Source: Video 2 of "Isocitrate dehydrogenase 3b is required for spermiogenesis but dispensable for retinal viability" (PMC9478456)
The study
The authors use mice lacking Idh3b throughout the body (CRISPR/Cas9 deletion of 343 bp in exons 2 to 4). Idh3b encodes the beta subunit of isocitrate dehydrogenase 3, a mitochondrial TCA cycle enzyme. They examine metabolism, vision and male fertility, with heterozygous mice as the usual controls.

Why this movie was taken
To look at live cells from the cauda epididymis, where mature sperm are normally stored. The tissue of a homozygous knockout male was dissected in 1 ml alpha minimum essential medium and the released cells were recorded on an EVOS FL Auto 2 imaging system. Single panel, grey light-microscope image; no fluorescent marker is described. A companion movie shows a heterozygous control. The supplied caption says only "Video 2"; the genotype comes from the text. Age is not stated for the movie (related still images are from postnatal day 50). Frame interval, duration and scale are not given; many frames are duplicates.

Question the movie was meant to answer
What do the cells in the cauda epididymis of this mouse look like, and do they move?

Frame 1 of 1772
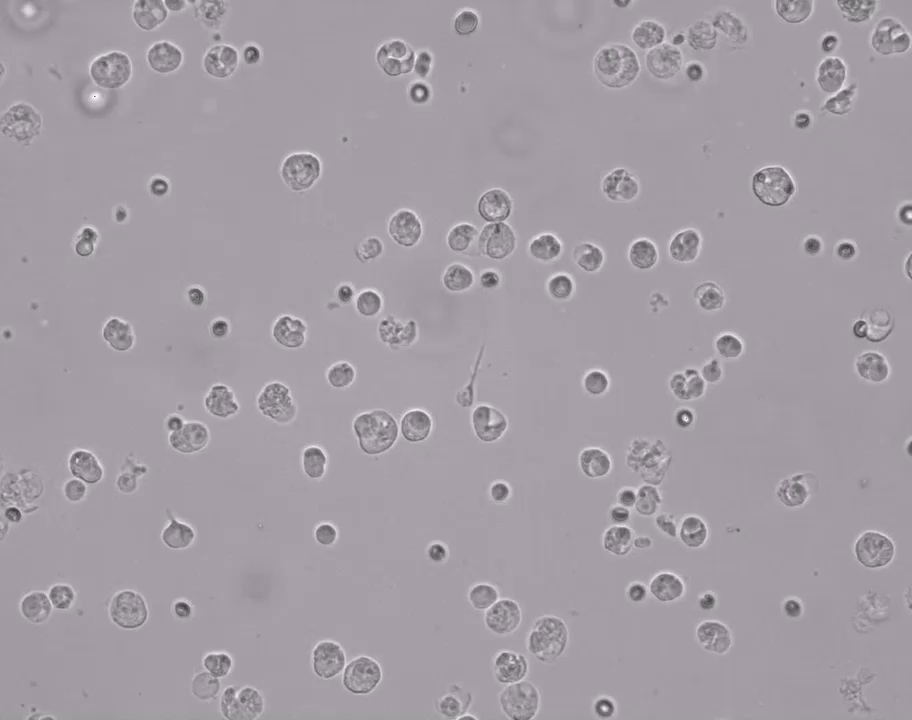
The cauda epididymis of this knockout is releasing mostly round cells, where a fertile male would release dense, hook-headed sperm. Normally, spermatids in the testis condense their nuclei, grow a flagellum and shed most of their cytoplasm. The resulting sperm mature along the epididymis and wait in the cauda, and in mice they swim once released into medium. IDH3 converts isocitrate to alpha-ketoglutarate in mitochondria, yielding NADH for respiration. The movie asks whether germ cells lacking its beta subunit become sperm that can move.

The larger cells are rounded and granular, some lobed or with several internal compartments. They are probably immature germ cells shed early from the seminiferous epithelium, and the compartmented ones may be multinucleate or degenerating. Without markers, leukocytes or epididymal epithelial cells cannot be excluded. The small dense spheres could be red blood cells, cytoplasmic bodies or dying cells, and ragged clumps suggest some cells have broken down.

One cell near the centre has a tapering tail only about two round-cell diameters long and a bulky, unhooked head end. A mouse sperm flagellum should be several times longer, so this is probably a malformed or unfinished spermatid, unless part of the tail is out of focus. One still frame cannot show whether it beats.

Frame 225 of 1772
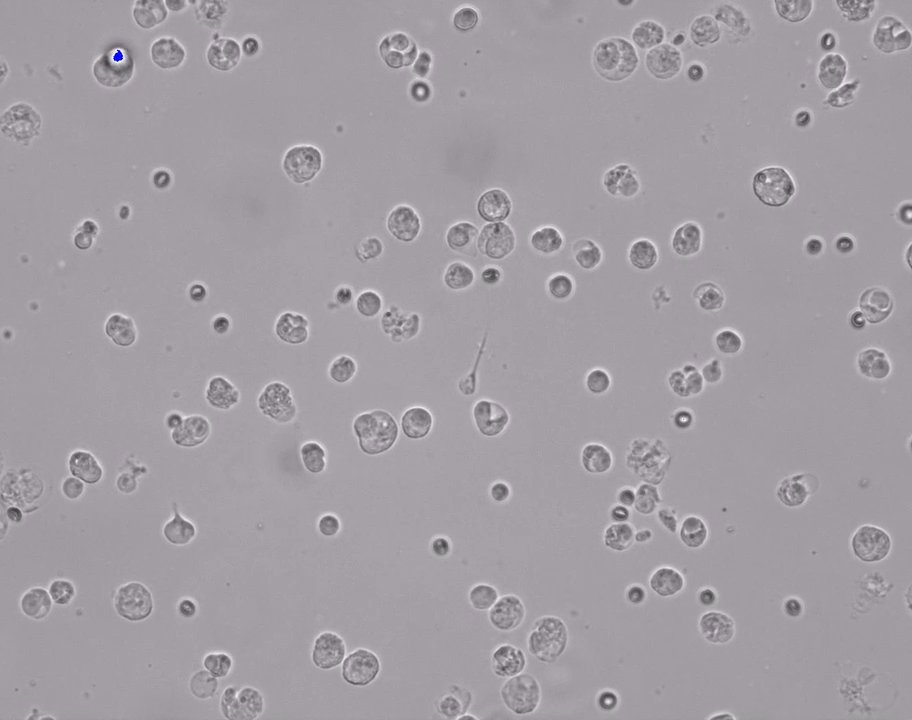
The tailed cell is not swimming. Its tail keeps the same straight shape and angle throughout, whereas a beating flagellum should have been caught in different bends. The cell does shift by about half a head length, but loose round cells beside it slide the same way and settled ones stay put, so slow flow of the medium is carrying it.

Why it is still cannot be read from this movie. An incompletely built axoneme would fit its misshapen head and short tail, and so would cell death. Loss of mitochondrial ATP is possible, but mouse sperm can power beating largely by glycolysis and this medium contains glucose, so a TCA cycle defect alone may not explain it.

A pear-shaped round cell bears a short stub that leans slightly but does not beat; it may be an early spermatid with a stunted flagellum, or merely a cytoplasmic protrusion. A few round cells turn, showing their compartments from new angles, with no sign of crawling or division.

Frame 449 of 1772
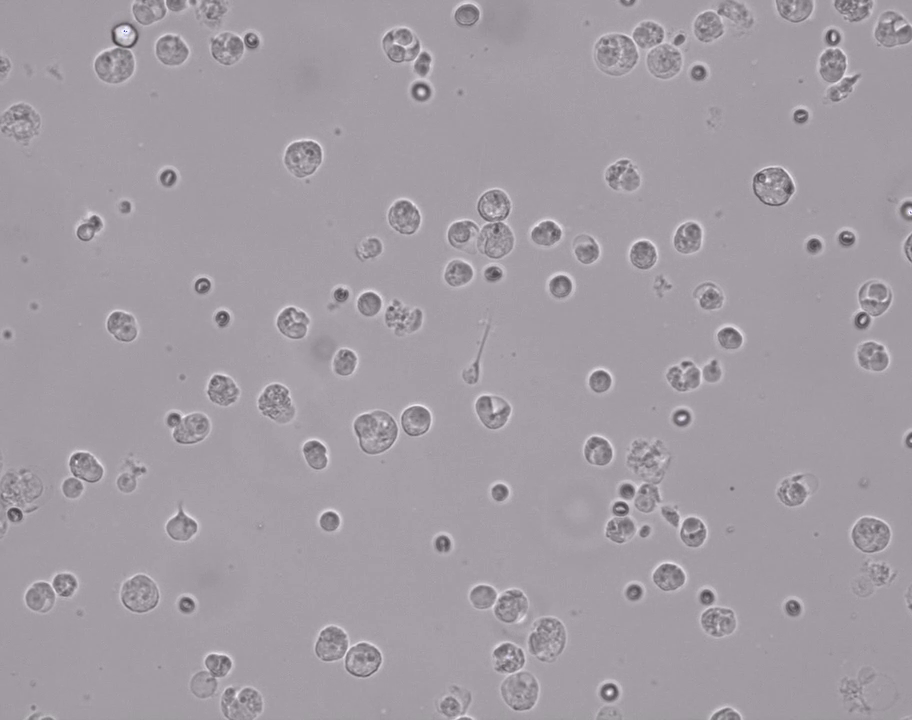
The tailed cell is still being carried, not swimming. Its tail stays straight and at nearly the same angle while the whole cell slides about half a head length, moving tail first in step with the round cells around it. A swimming mouse sperm would advance head first.

Blurred shadows, probably cells suspended higher in the medium, drift steadily the same way but much faster, while several cells, presumably resting on the dish, hardly move. Motion that increases with height is what slow flow over a surface produces, which strengthens the passive reading.

The tail now looks slightly longer, with a faint outer stretch, so part of it probably lies out of focus and its true length remains uncertain.

The stub on the pear-shaped cell has only tipped toward upright. Round cells turn, but none visibly divides or crawls, and already ragged cells have not broken down further, so much of that damage predates this interval.

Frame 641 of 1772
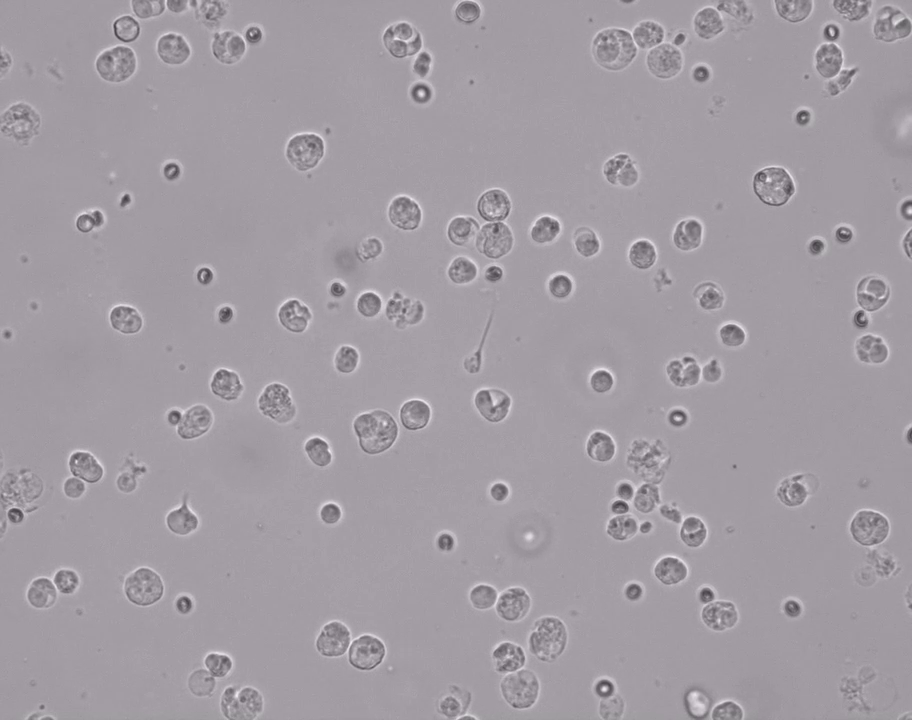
No germ cell becomes motile over this interval, and the tailed cell remains a passenger. It slides roughly another half head length tail first, keeping its straight shaft at nearly the same angle. The cell just beyond its head moves the same way but less far, while a larger lobed cell nearby stays fixed, presumably resting on the dish.

A pale, thread-like body seems at times to put a crook in the tail tip, but it is probably drifting debris rather than part of the flagellum. It travels outward along the shaft faster than the cell itself moves, then separates and lies ahead of the tip. The shaft shows no bend of its own. Its outer stretch still fades out of focus, so the true tail length remains uncertain.

The stub on the pear-shaped cell now tips slightly past upright, too little and too slowly for beating. Several round cells turn, one near the centre now showing distinct lobes, which fits several nuclei or blebbing, though neither can be distinguished without a DNA stain. No division or fresh rupture is evident.

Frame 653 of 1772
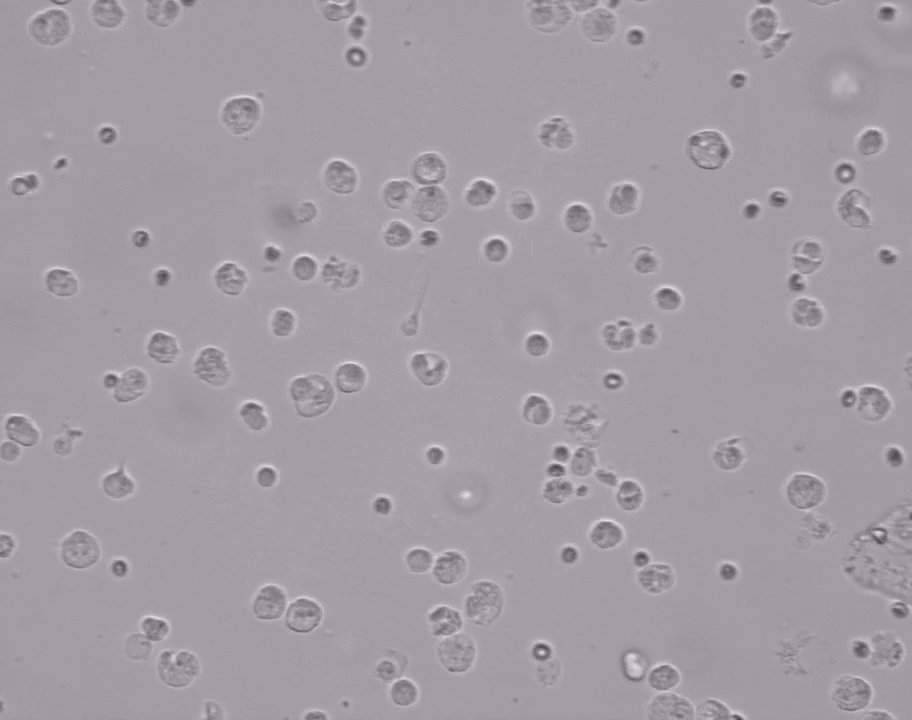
The cells have not moved themselves here: the operator moved the dish, so every cell, including the settled lobed one that barely drifted before, jumps by the same distance in the same direction. The tailed cell makes that jump with its neighbours, keeps its place among them and holds its shaft straight at the same angle, so it still shows no beating or swimming. Its tail looks fainter because focus softened with the move, not because the flagellum is shrinking. The stub on the pear-shaped cell also stays upright.

The new area extends the earlier picture: more round, compartmented cells and ragged remains, but no second cell with a clear flagellum. A granular mass several round-cell diameters across now appears at the edge. It is probably a piece of epididymal tissue freed by dissection, or a compacted clump of shed germ cells and debris; nothing here distinguishes them. The scarcity of sperm-like cells is therefore not peculiar to the first patch.

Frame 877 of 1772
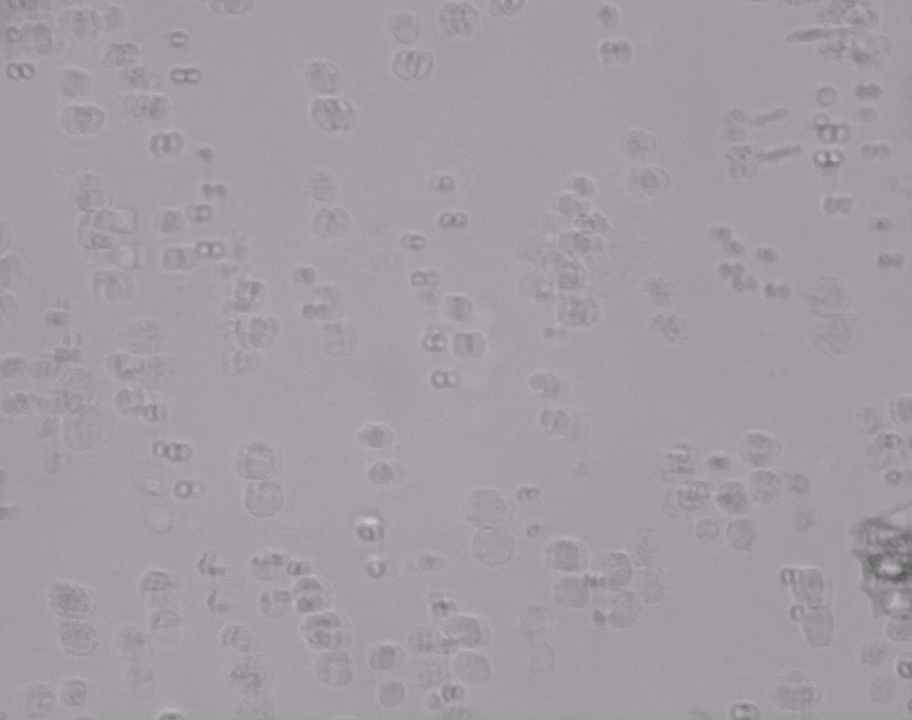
The tailed cell leaves view without having swum. While it could still be followed in sharp focus, its shaft stayed straight and it held its place among the round cells as the operator moved the dish. Persistent immobility over this long a watch makes a brief pause between bouts of beating less likely, though it still does not separate a defective flagellum from a dead cell.

During a later pause in the dish movement, a second tailed cell lies among the round cells. It has a small round head and a very thin, nearly straight tail, and neither changes position or angle while the dish is at rest. At least two of the released germ cells had therefore begun a flagellum, although the suspension is again mostly round cells. Fast dish movement at the end smears and doubles each cell, so further thin tails could be missed and the paired outlines are not divisions. A short rod could be an elongated germ cell or debris.

The granular mass, now seen whole, has angular edges and refractile inclusions without obvious cell outlines, favouring a tissue or debris fragment over clumped germ cells.

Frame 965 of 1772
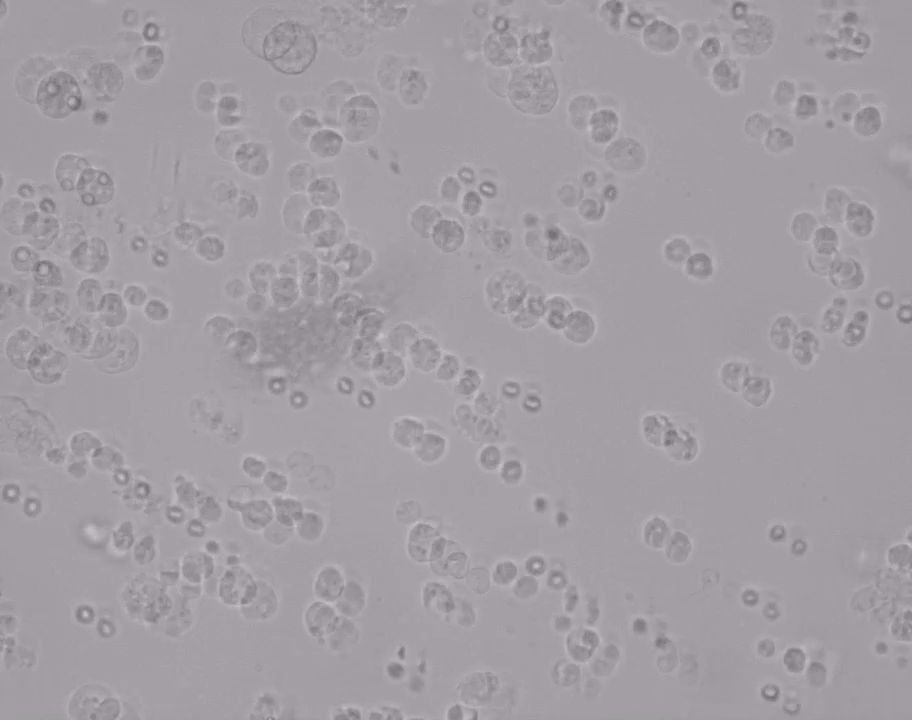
The second tailed cell still does not swim. Its very thin, nearly straight tail holds its angle during both pauses between dish movements, and it keeps its place beside the same small dense cell and ragged remnant. A flagellum that stays straight through separate pauses is unlikely to be merely resting between strokes, although each pause is short.

The small dense cells now look more like red blood cells from vessels cut during dissection, because many show a pale centre face-on or a slit edge-on, as biconcave discs do. If so, at roughly 6 µm each, the visible tail is only about 25 µm, against about 120 µm in normal mouse sperm, although a faint end could be missed.

In sharp focus the short rod has no visible flagellum, making debris likelier. A flat fibrous sheet with round cells along its edge is probably torn tissue, or material from lysed cells. The doubled cells in the latest view reflect dish movement, not division.

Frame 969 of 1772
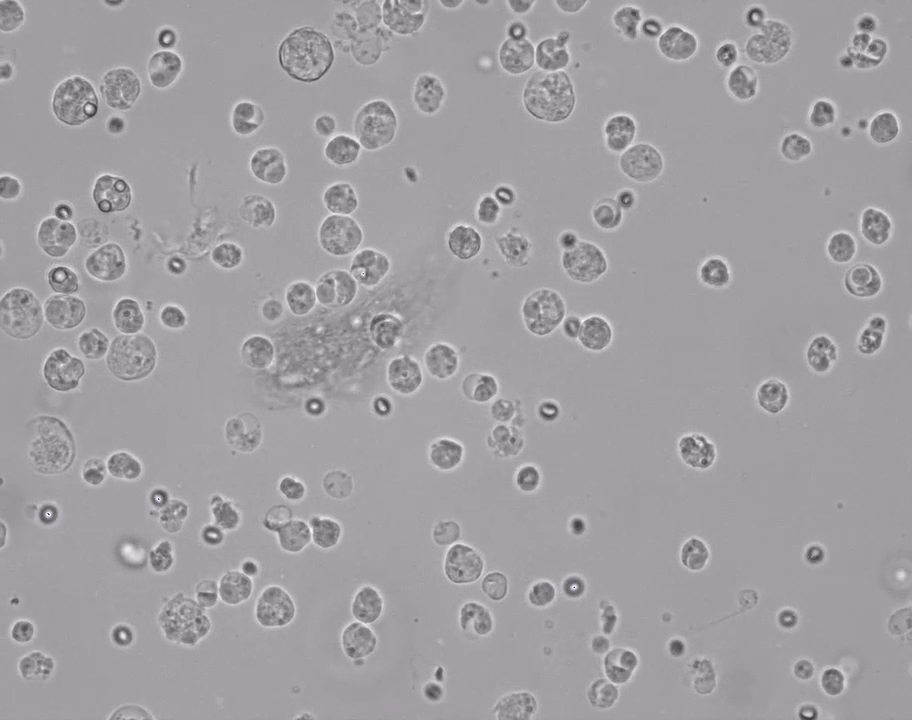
The suspension is at rest again, and no cell moves on its own. The second tailed cell keeps the same place and tail angle, but this pause is too short to add much to the case for immobility. Each doubled outline has resolved into one cell, confirming that none was dividing.

In sharp focus, the tailed cell's head is a pale ring with a small dense spot, about as wide as the presumed red cells. It lacks the compact, hooked nucleus of a mouse sperm, so nuclear shaping probably failed or stopped early, or leftover cytoplasm hides the nucleus.

Many round cells contain clear compartments pressing their contents into a crescent, and some hold dark-rimmed spheres. Vacuolating, degenerating germ cells are likely, but phagocytes with engulfed material could look similar.

Beside a ragged remnant, a short rod continues into a fine thread. It could be a detached or malformed flagellum, or a strand of lysed material; it shows no beating.

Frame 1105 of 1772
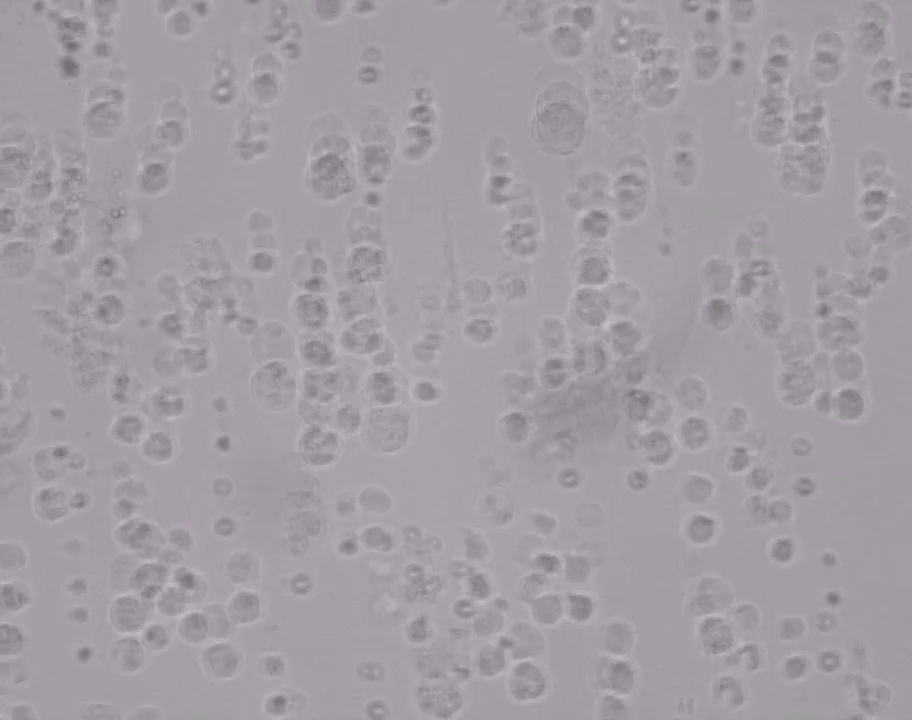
The second tailed cell stays motionless through a much longer pause, adding the evidence the last note lacked. From its first sharp view here until the operator moves the dish again, its head keeps its place among its neighbours and its thin tail holds the same line. Loose round cells hardly drift, so flow is not masking a weak beat. The cell may be stuck to the dish, but that alone would not explain a still tail: live mouse sperm caught by the head usually keep lashing. A defective axoneme, energy failure or death all remain possible.

Another possible tailed cell is just as still. A slim dark body, about as long as a presumed red cell is wide, has a thin thread curling from one end for nearly 20 µm. It could be a condensed head with a short, coiled flagellum, or a red cell on edge touching a strand of lysed material. Changing focus sharpens the thread, but it does not beat. The thread beside the ragged remnant also keeps its line.

The vacuolated cells keep their compartments and outlines, with no visible rupture or crawling. Slow leukocyte crawling cannot be excluded without knowing the elapsed time. The stacked outlines in the latest view come from dish movement, not division.

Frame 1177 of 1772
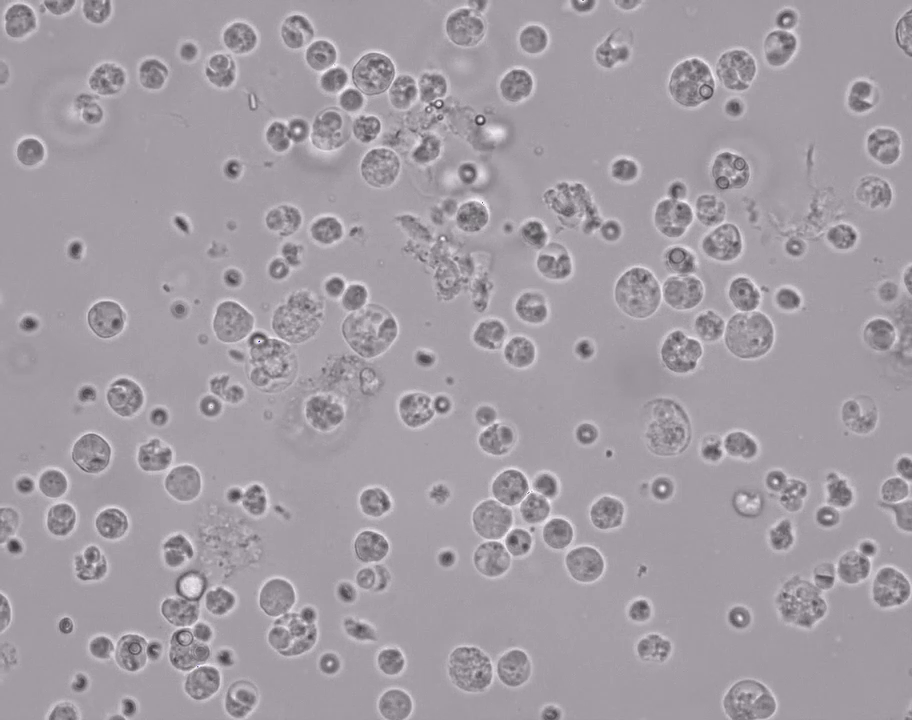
The released cells still show no movement of their own. Through two more dish movements, each group keeps its arrangement, including a rosette of touching round cells that shifts as a unit. These cells may be stuck to each other or the dish, or may be germ cells still joined by the cytoplasmic bridges their clones normally share, though no bridge can be resolved. The rod and thread beside the ragged remnant also hold the same line, so they still give no sign of a working flagellum.

The newly exposed area adds several large cells packed with compartments. In other mice with disrupted spermatogenesis, bridges between spermatids can open and merge them into multinucleate cells; that would fit here, but vacuolation would look similar. The dark-rimmed inclusions stay put inside their cells, and could be lipid droplets or engulfed material. Thin granular patches are probably remains of lysed cells. A few small spindle-shaped bodies could be condensed spermatid heads or tilted red cells, but none has a clear tail. The second tailed cell is no longer identifiable.

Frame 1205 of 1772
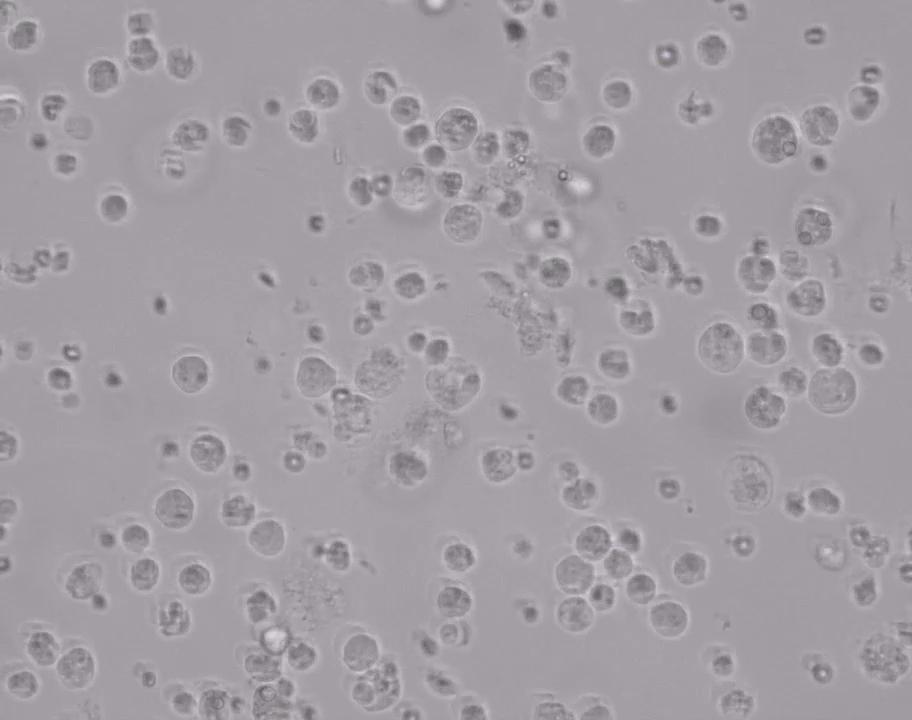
The released cells stay passive. Through a brief pause no germ cell changes place or shape, and the thread beside the ragged remnant keeps its line. The pause is short, but control sperm in the companion movie visibly change tail shape within a few frames, so ordinary beating would probably have shown if the two recordings share a frame rate. Slow crawling remains untested. When the operator then moves the dish, every cell shifts by the same distance, including those held above the focal plane, so the medium is now nearly still.

One earlier point needs correcting: the rosette moving as a unit does not show that its cells are attached, because separate cells kept their spacing just as well. Cytoplasmic bridges between clonal germ cells therefore remain only a possibility.

The newly exposed strip again holds round and small dense cells, with no clear flagellum, though motion blur could hide a thin one. The same blur explains the fading of vacuoles and dark-rimmed inclusions; nothing indicates that cells lost them or lysed.

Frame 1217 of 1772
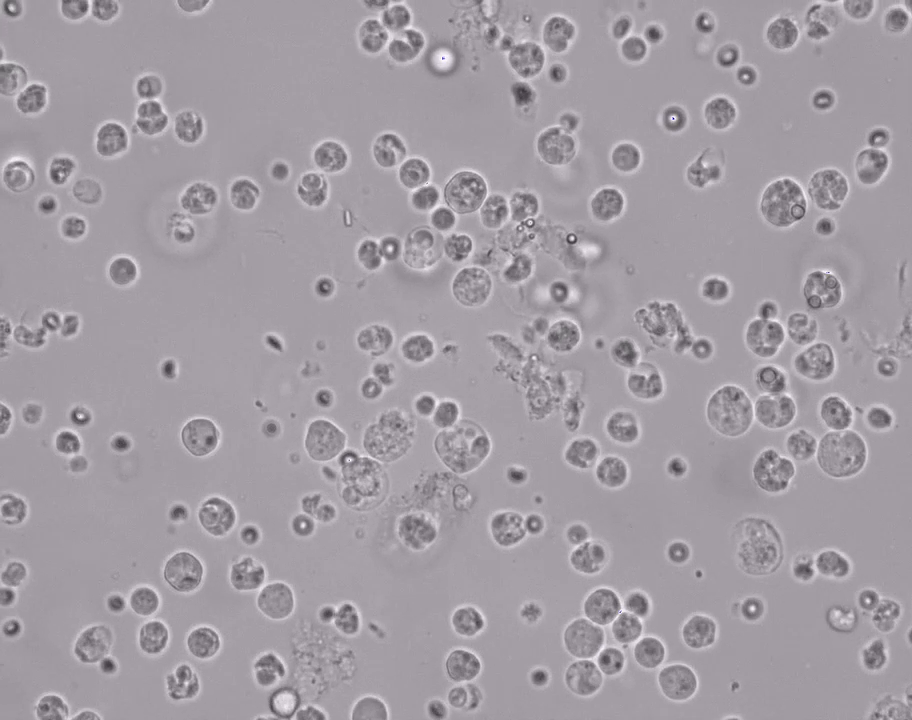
The cells are at rest again in sharp focus, and none has moved on its own: the whole population has shifted together with the dish. The vacuoles, granules and dark-rimmed inclusions seen earlier are back in the same cells, confirming that blur had hidden them and that nothing lysed. One large cell now shows at least two inclusions, more probably revealed by focus than newly formed.

Several large cells hold multiple dense patches. These could be clumped chromatin in a spermatocyte or several small nuclei in fused spermatids, and only a DNA stain would separate them.

Blur had indeed been hiding thin structures. A faint, wavy thread lies free among the round cells, a curved filament arches over a small cluster, and a ragged body carries a curled extension. Broken or coiled flagella would look like this, but so would strands from lysed cells or a collapsed membrane. None visibly beats, though this sharp view is too brief to test that, and none leads to a hooked sperm head.

